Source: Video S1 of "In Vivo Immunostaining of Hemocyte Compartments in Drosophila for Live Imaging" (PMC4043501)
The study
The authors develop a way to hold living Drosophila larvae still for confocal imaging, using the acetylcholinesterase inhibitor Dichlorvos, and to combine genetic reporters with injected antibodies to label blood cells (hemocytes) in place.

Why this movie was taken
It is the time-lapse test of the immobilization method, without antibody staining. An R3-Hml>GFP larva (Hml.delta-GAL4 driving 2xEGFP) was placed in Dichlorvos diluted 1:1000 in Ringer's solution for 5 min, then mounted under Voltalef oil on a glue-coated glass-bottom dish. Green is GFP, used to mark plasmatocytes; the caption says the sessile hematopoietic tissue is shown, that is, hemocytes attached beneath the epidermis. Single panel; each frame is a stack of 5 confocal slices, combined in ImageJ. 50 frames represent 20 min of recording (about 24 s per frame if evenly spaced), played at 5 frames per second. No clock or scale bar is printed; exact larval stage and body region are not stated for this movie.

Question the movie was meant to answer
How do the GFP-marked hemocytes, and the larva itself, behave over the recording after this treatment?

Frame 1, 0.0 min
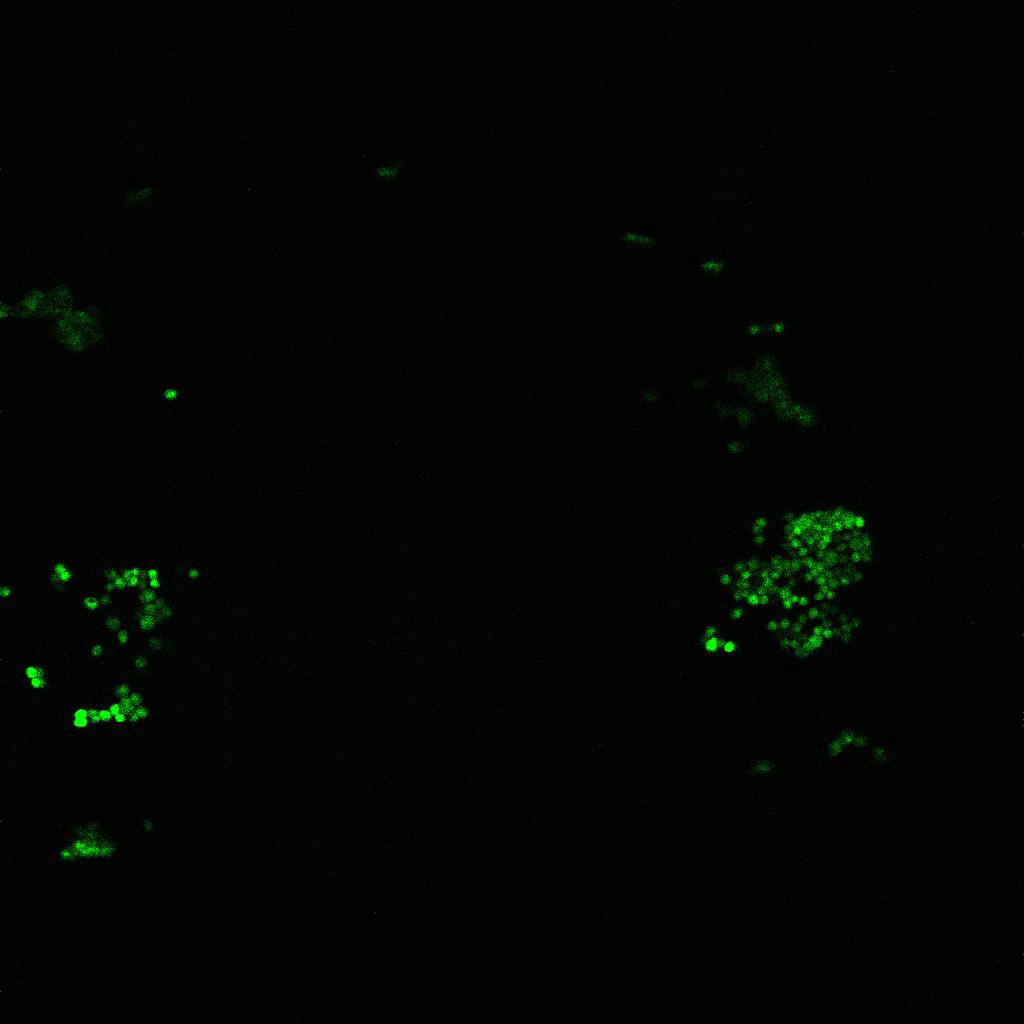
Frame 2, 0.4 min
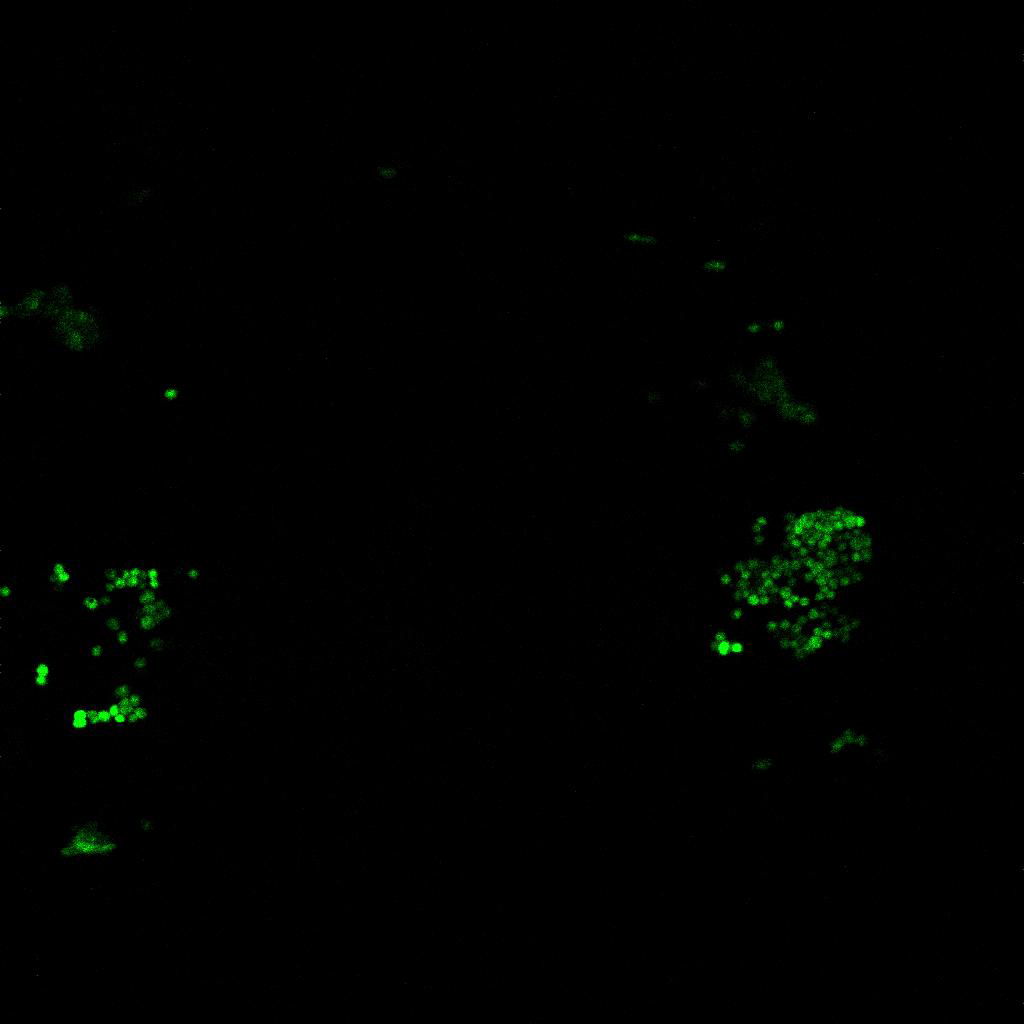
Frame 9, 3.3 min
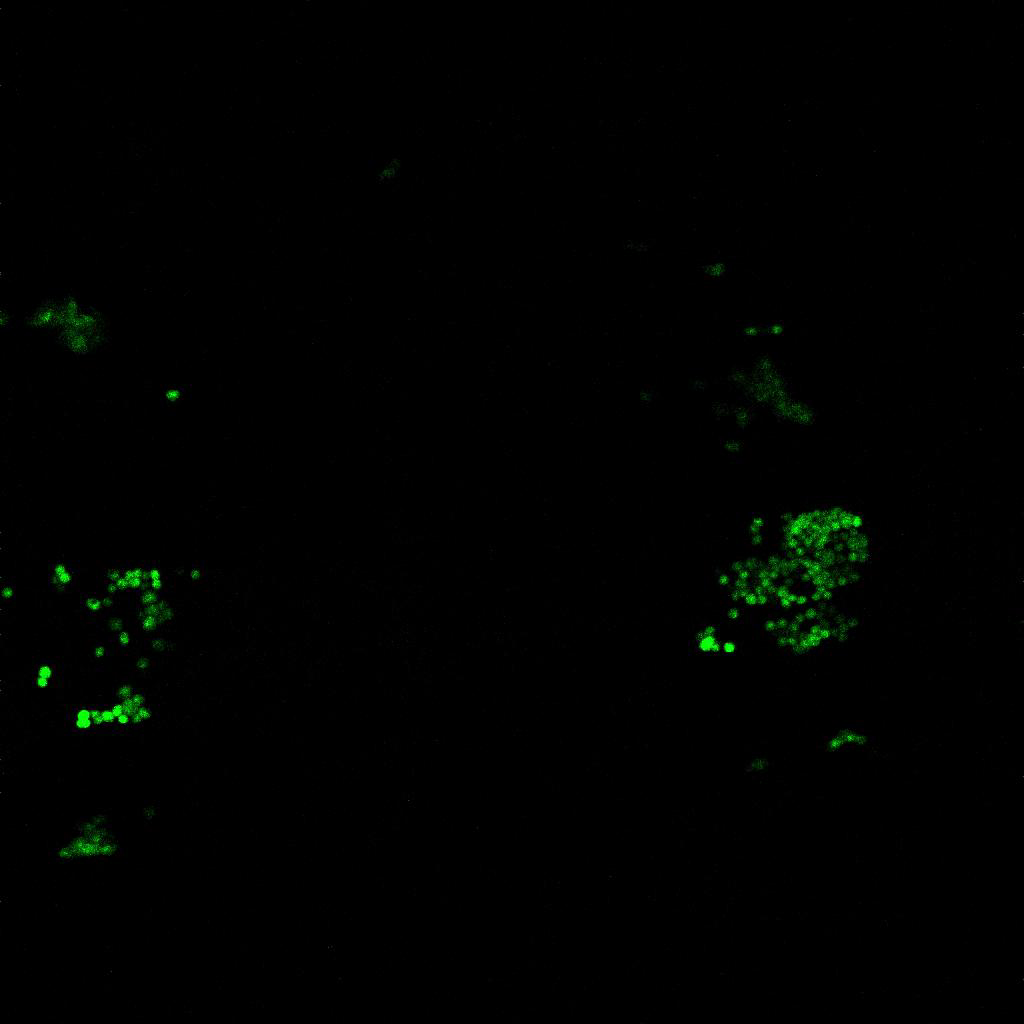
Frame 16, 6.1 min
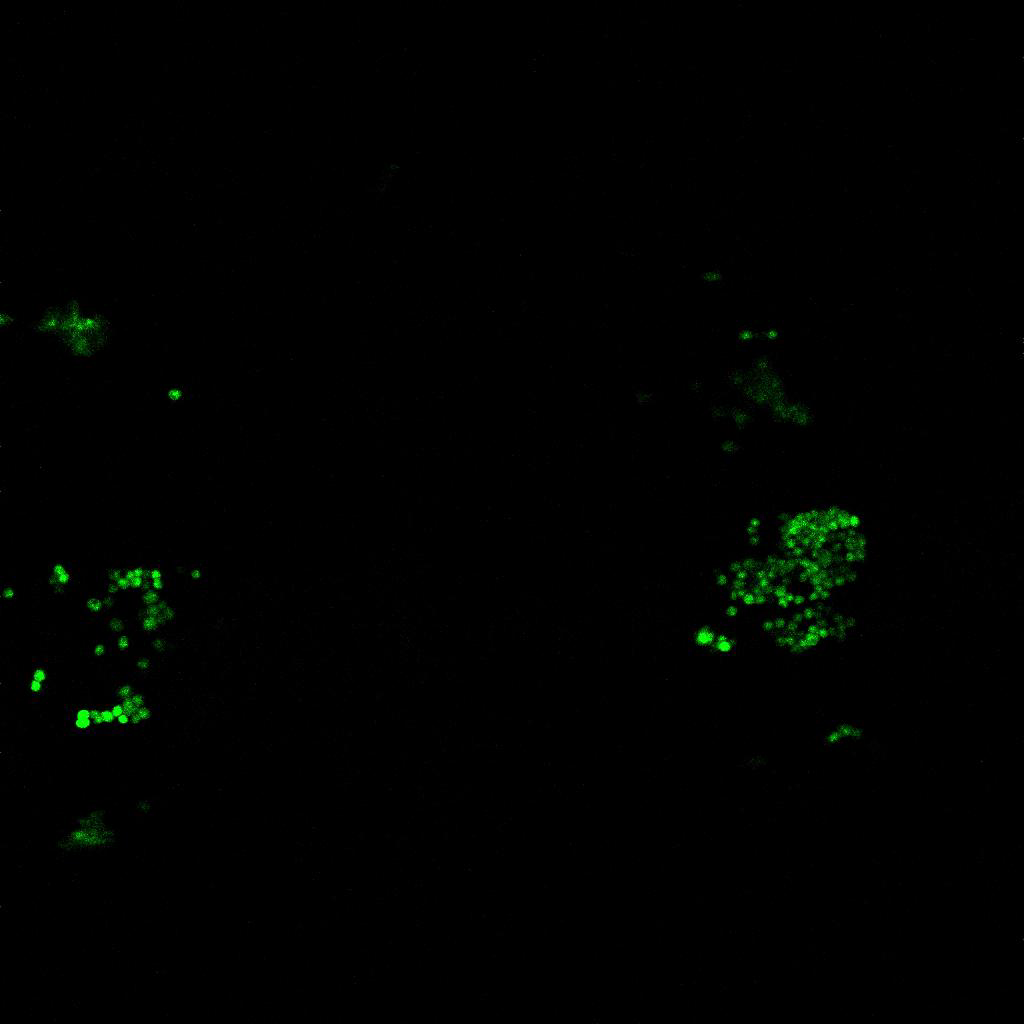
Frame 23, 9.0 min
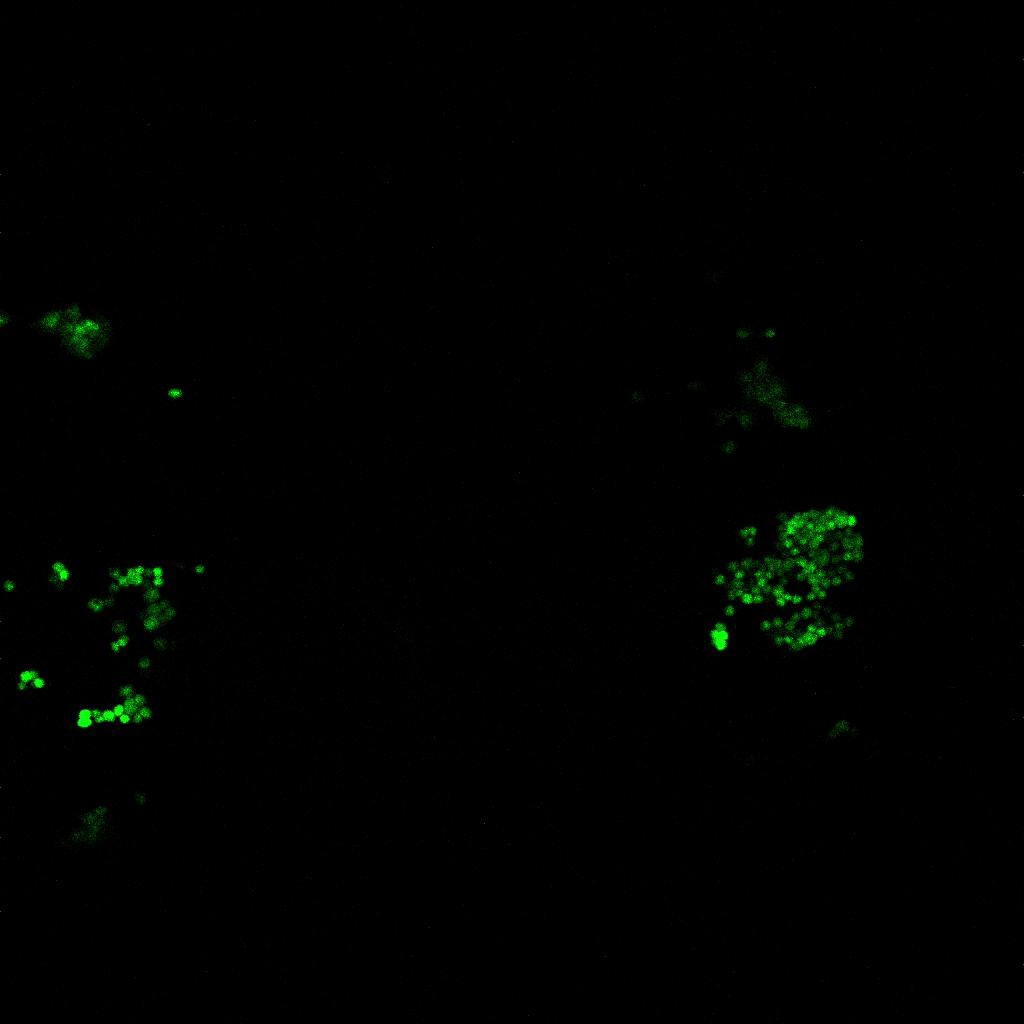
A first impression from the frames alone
Swings of the tethered clumps grow before the surge, as if internal motion builds up. Seen: after an initial shift at 0.0-0.4 min, the sparser segment's bright pair stays nearly in place until about 4.5 min. It then swings outward and back around 4.9, 6.5 and 7.8 min, and further at 8.6 and 10.2 min, just before the batch appears at 10.6. The clump beside the patch also opens and folds most strongly from 8.6 min. Inference: internal fluid or organ movement may increase over minutes, from fading paralysis, rising cholinergic excitation, or gut or heart activity, rather than starting suddenly. This would turn the surge into the peak of a trend. The 24 s sampling may alias a faster rhythm, and loosening of the tether could also enlarge the swings.

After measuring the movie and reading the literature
One loose blood-cell pair swings; neighbour doesn't follow
In one immobilized fly larva, one of two loosely held blood-cell groups is almost still for four minutes and then swings by up to several cell-widths before a mass of free cells appears, while the other group moved from the start and shows no build-up, so a body-wide rise in internal motion is not supported; why the one pair starts to swing is untested.

Sessile hemocytes sit under the larval epidermis in segmental patches. Most hold still here; two groups are only loosely held: a bright pair in the left segment and a clump beside the dense patch on the right. The first reader proposed that their swings grow before a mass of free cells appears at 10.6 min, as internal motion builds up. The decisive tests, a flow tracer and fast imaging in several larvae, cannot be run on these files. The test that can be run, whether the second group follows, came out against the proposal: growth is present in 1 of 2 groups.

The left pair does what was described. Relative to the chain beside it, its median step is 0.7 px in frames 3-11 and 8.2 px in frames 12-26, and the listed excursions are visible. Brightness is steady.

Whether this is a switch or a ramp is undecided. Steps do not grow between frames 12 and 21 (rho 0.07) and log steps favour a jump, but raw steps favour a ramp. The largest swings, from frame 22, include additional cells.

At frame 11, just before swinging, the spacing of the two cells rises from 9.8 to 13.7 px, and then stays near 10.8 px; a control doublet does not change. This suggests a local change in attachment. Motion during the scan could stretch the image at frame 11, and a tilt could explain the lasting difference, so loosening is inferred, not seen.

The second clump steps 12 px already at frame 4, and is the same before and after frame 12 (3.6 and 4.4 px, p=1.0). Its opening and collapse at frames 22-23 is one real event. The groups are uncorrelated. Attached cells in the right segment show no significant change (0 of 4 tiles); 2 of 5 left tiles jitter slightly more, 2 show no significant change, 1 falls. A small left-segment rise in motion therefore remains possible. Free cells are practically absent until frame 24, and arrive in number at 27.

Slow shortening of the larva runs from the beginning and does not match the onset. Video S2 shows neither loose clump nor free cells, but is a different larva.

The source paper reports normal circulation and minor movements, and none of its three figures shows this time course. Exchange between attached and circulating states is established. What is left is one pair in one larva, sampled every 24 s: low interest.

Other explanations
1) Body-wide build-up of internal motion (first reader), about 10%. For: left pair. Against: second loose group flat, 0 of 4 right-segment tiles changed significantly, no left-right coupling, no gradual rise of free cells before 24.
2) Rise of flow or organ/body-wall motion only in the left segment, about 27%. For: 2 of 5 left tiles rise (p=0.03, 0.05), chain jitter rises within frames 12-26 (rho 0.65, p=0.008). Against: changes of about 0.3-0.4 px against 7.5 px for the pair; 2 of 5 do not change significantly and 1 falls.
3) Slow shortening or settling of the larva, about 4% alone: chain-to-patch spacing falls about 12 px from frame 2 to 26, but from the start and pausing at 20-26.
4) Aliasing at 24 s: limits all reading of period and true amplitude; stationary aliasing is unlikely to keep the pair near still for nine intervals. About 3%.
5) Focus, bleaching or tracking artefact, about 1%: brightness steady in frames 2-26, seen by eye, fixed cells do not follow.

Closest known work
Nearest opened: PMC4359741 (passages). Same: states that hemocytes continuously exchange between sessile patches and circulation (citing Babcock 2008, Welman 2010) and leave patches on mechanical stimulation; live imaging of glued larvae shows many wild-type sessile cells holding position. Differs: no partly held group followed in time and no cholinesterase inhibitor in the passages read. Left as new: only a timed record of one pair passing from nearly still to swinging.
PMC5537569 (passages). Same: resident cells can be dislodged and re-adhere in 30-45 min; cholinergic agonist changes residency within 15 min. Differs: carbachol increases residency, opposite to loosening; no clump motion tracked in the passages read.
PMC4043501: source, opened. PMC7603477 and PMC11664169: search results only, not opened. Eight searches made; Babcock 2008 and Makhijani 2011 not retrieved.

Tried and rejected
A check windows missed the chain; a check cut off the patch clump and misplaced control cells. Only the left-pair track and corrected chain of a check are kept; the clump comes from a check. Peak-based spacing of a check (8.9 to 10.8 px) was replaced by sub-pixel fits (9.8 to 10.8). The generic tracker's large S2 steps (up to 30 px) are window/threshold artefacts: crops show stationary, dimming clusters; not used. Evidence against the switch reading (raw-step ramp fit, rho 0.46 within 12-26, jitter increase in 2 left tiles) is kept. Tile Lcl falls rather than rises; it is faint and its steps include registration noise.

